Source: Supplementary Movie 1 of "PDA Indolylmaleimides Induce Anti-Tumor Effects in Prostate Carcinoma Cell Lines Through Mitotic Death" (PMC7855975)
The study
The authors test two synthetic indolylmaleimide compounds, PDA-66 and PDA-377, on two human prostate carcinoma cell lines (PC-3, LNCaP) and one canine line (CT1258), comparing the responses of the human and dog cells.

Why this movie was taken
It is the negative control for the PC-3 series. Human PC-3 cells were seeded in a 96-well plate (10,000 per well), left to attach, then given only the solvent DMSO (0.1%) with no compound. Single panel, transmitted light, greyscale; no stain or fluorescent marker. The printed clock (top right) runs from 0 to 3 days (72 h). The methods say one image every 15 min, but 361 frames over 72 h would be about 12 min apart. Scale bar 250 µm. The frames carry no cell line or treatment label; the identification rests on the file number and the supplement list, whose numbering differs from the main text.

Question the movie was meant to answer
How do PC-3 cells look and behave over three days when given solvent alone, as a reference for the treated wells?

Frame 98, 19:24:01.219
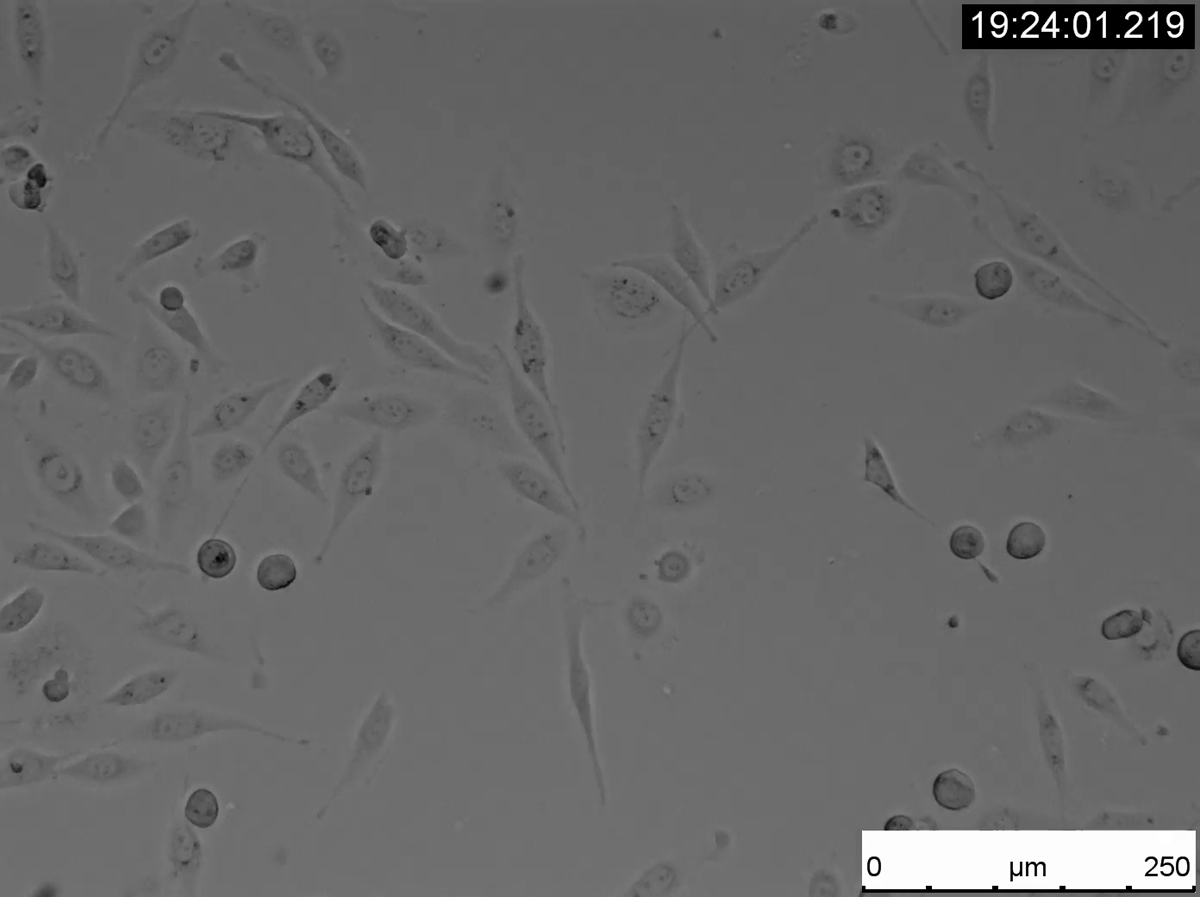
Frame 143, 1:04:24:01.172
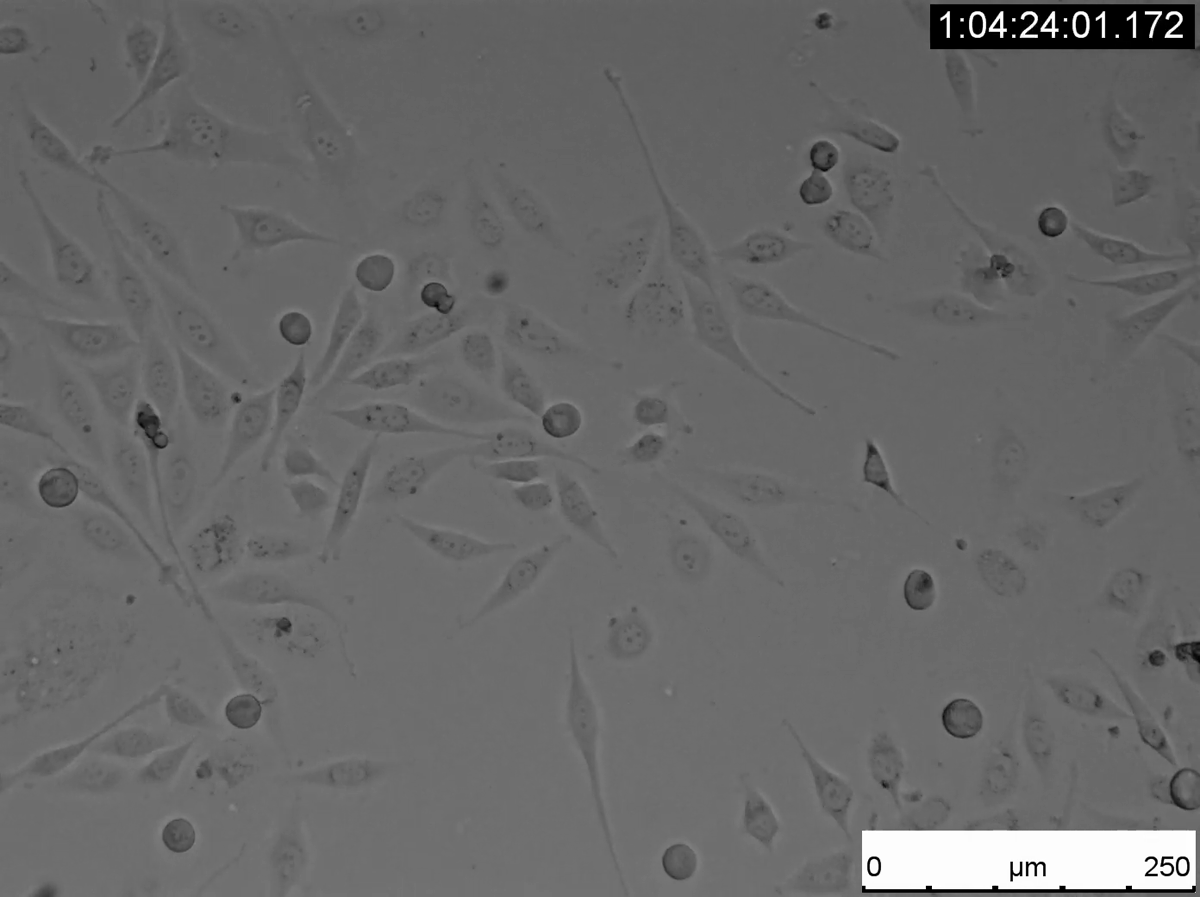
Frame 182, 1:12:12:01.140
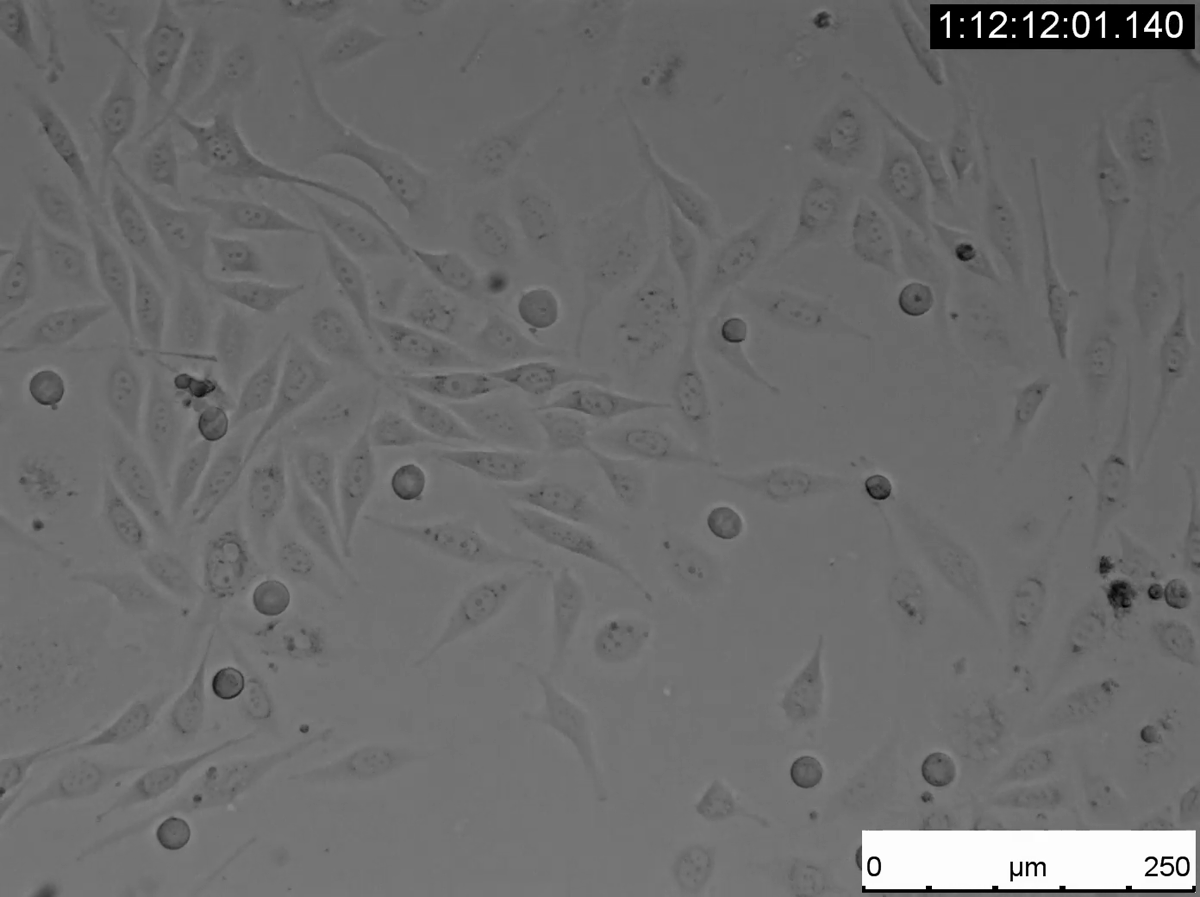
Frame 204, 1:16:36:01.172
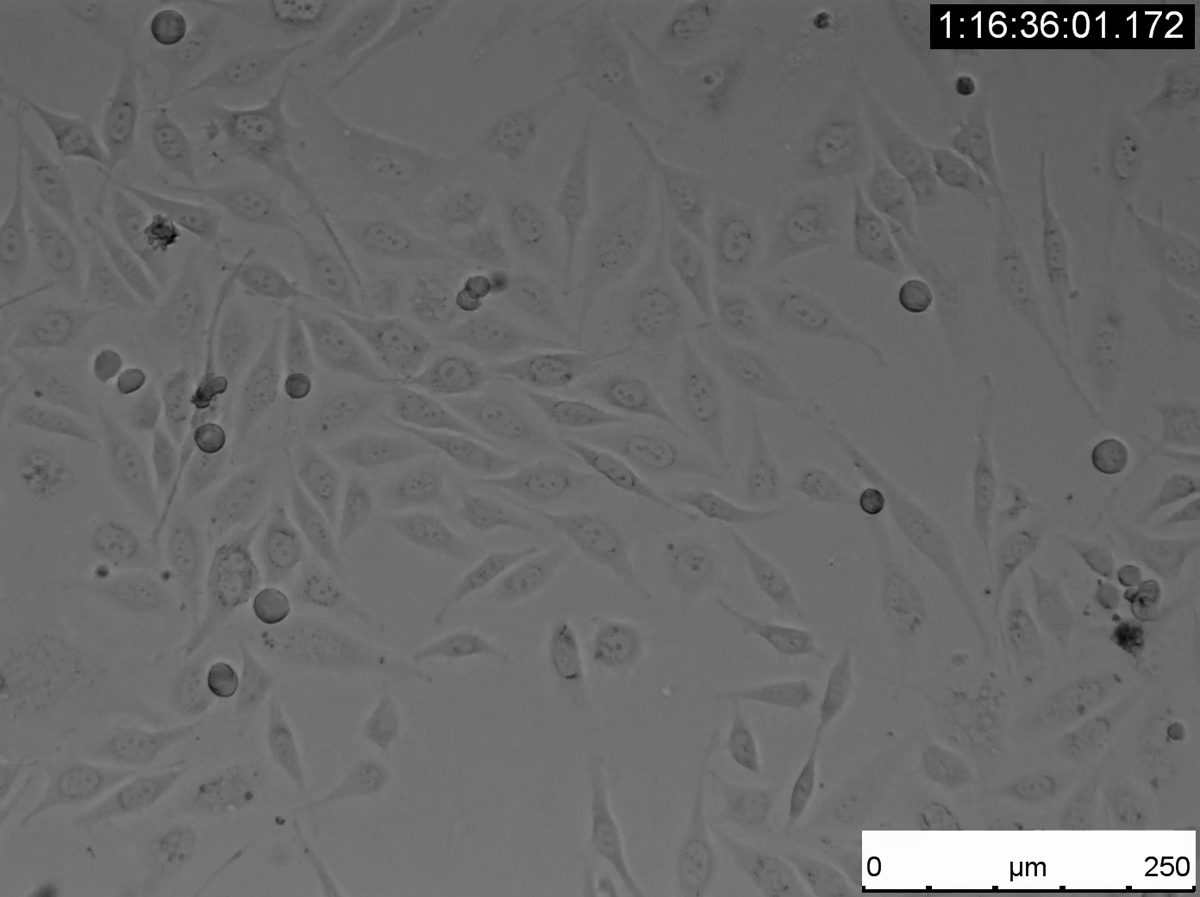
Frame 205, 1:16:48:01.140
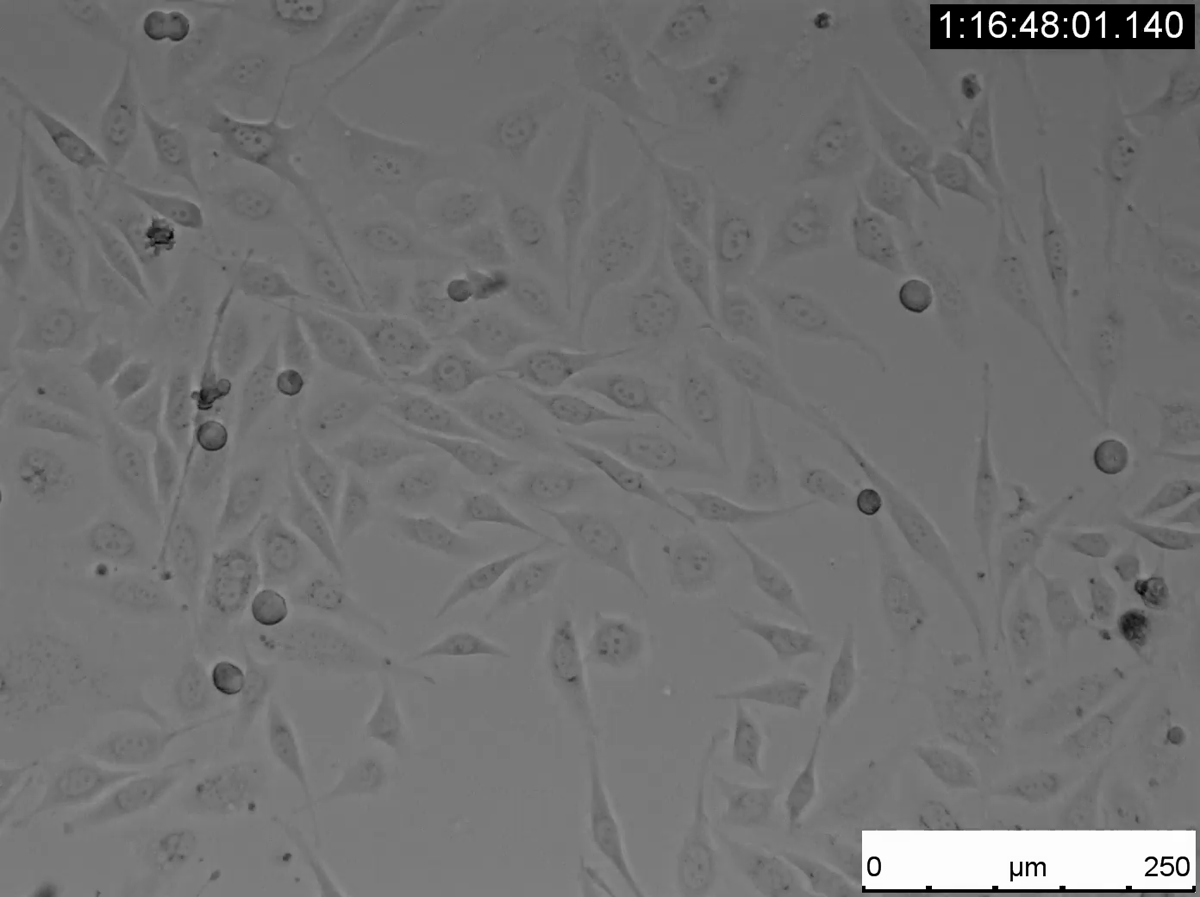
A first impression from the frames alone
Cells that respread singly after ten hours of rounding die much later, in solvent alone. Seen: one left-centre cell rounds by 16.4 h, blebs near 26.6 h, respreads as one granular cell by 28.4 h, stays in nearly the same place until 55.4 h, and is a dark compact ball by 57.6 h. A second cell further left is round at 20.4-30.8 h, is a flat granular cell by 34.8 h, and is a dark ball by 43.2 h. A large lower-right cell, round until about 32.8 h, leaves a granular patch, and a dark ball stands there by 43.2 h. Known: cells that slip out of a prolonged mitosis can arrest or die in the next interphase. Inference: here the death clock runs for roughly 10 to 30 h after slippage without any drug. The notes recorded these rounding and death events as separate items; linking them gives single-cell histories. A treated-well count of late dark balls could therefore include deaths from failed mitoses that happened a day earlier.

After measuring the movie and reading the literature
Some failed divisions are followed by late death
In a film labelled as solvent-only human prostate cancer cells, three of about fourteen cells that stayed rounded for hours and then flattened again died abruptly 9 to 31 hours later, while the other eleven were not seen to die.

Two tests the claim needs are missing: survival of normally divided cells was not measured, and no second solvent well of these cells was available. What follows are single-cell histories, not a demonstrated risk.

Most cells here round briefly, split and flatten, and the field fills over three days. A minority stay round for many hours. About fourteen of these clearly flattened again, and three died later.

The left-centre cell rounded at 15.6 h. At 25.8 h it did not respread singly, as first reported, but cleaved into a large and a small body, joined for a time by a thin strand, and both flattened. The large one held several round nuclei and collapsed to a dark ball between two frames at 57.4 h. Its small sibling collapsed at 67.8 h. The second cell was round from 20.2 to 30.8 h, flattened as one cell and collapsed at 41.8 h. The third was round from about 14 h, respread at 33.0 h and collapsed at 41.6 h; its link is weaker, because the new ball first appeared beside the vanished patch and tracking was coarse.

Seen: long rounding, flattening, multi-lobed nuclei, later collapse. Inferred: mitosis, slippage in cells 2 and 3, and apoptosis. Untested: why mitosis was long, and whether it caused the deaths.

Several results count against the wider claim. Eleven of about fourteen cells were not seen to die, one over some 40 h, though others were followed for only 4-16 h. Of about nine interphase deaths recognised in a non-exhaustive scan, only four had a seen long rounding; three spindle-shaped or triangular cells died without one. Intervals of 9, 11 and 32 h set no clock. Cells 2 and 3 died within 12 min of each other, so a shared disturbance is possible.

The words 'solvent alone' rest on the label. Video_2, listed as the lowest dose, shows mass rounding, and the text and the supplement list number the movies differently. Growth here fits a control. Light stress could lengthen mitosis.

The paper shows slippage with multinucleate survival under PDA-66 in Figure 2 and names post-slippage death as a possible fate; I found nothing on the control. A review lists death, senescence and renewed division as fates after slippage. The practical caution survives: some late dead cells in a control well can trace back to an abnormal division a day earlier.

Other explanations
1. Different cells moved into the positions: about 0.03 for cells 1 and 2; about 0.1 for cell 3 and the sibling (followed by eye only).
2. Background death unrelated to the mitosis: about 0.3; the needed comparison is missing. Cells 2 and 3 collapsed within 12 min of each other, and frame-difference jumps at f204-205 came about 1 h before, so a shared disturbance is possible.
3. The movie is not a solvent well: about 0.15-0.2. The supplement list numbers 48 movies, the text 15, and Video_2, listed as 0.25 uM, shows mass rounding. Growth and many ordinary divisions favour a control.
4. Light stress from repeated imaging prolonged the mitoses: about 0.3, untested, compatible with the main reading.
5. Rounding was detachment and not mitosis: excluded for cell 1, which cleaved; possible for others.

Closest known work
PMC7855975 (source, opened): nearest. Same cell line and setup, slippage, unequal daughters, multinucleate survival, post-slippage death named as a possible fate; differs in being drug-treated and in Figure 2 showing no death after slippage.
PMC6274067 (review, opened at passages): after slippage cells die, become senescent or keep dividing; differs in using microtubule poisons.
PMC9520339, PMC4868679, PMC7893169, PMC5997697, PMC7098889, PMC7429963, PMC4633180: abstracts only, not opened; drug-induced arrest or multinucleate PC-3 variants.
Left as new: only the single-cell histories in a nominally drug-free PC-3 well. Three searches found no such report, which is a weak negative.

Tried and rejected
First detector gave no output; the half-resolution one worked. Single respreading of cell 1: rejected. A dark ball at f318 (#78) could not be assigned to a cell, and one at f271 (#64) drifted in; neither is counted. The claim of enrichment of deaths after long rounding was dropped to 'untested' after counting deaths without a seen long rounding. The 310 brief round tracks include false positives and are not a count of normal divisions. Video_10 was opened as a hoped-for mild PC-3 well but looks strongly affected. Figure 2 was not matched to a movie field.

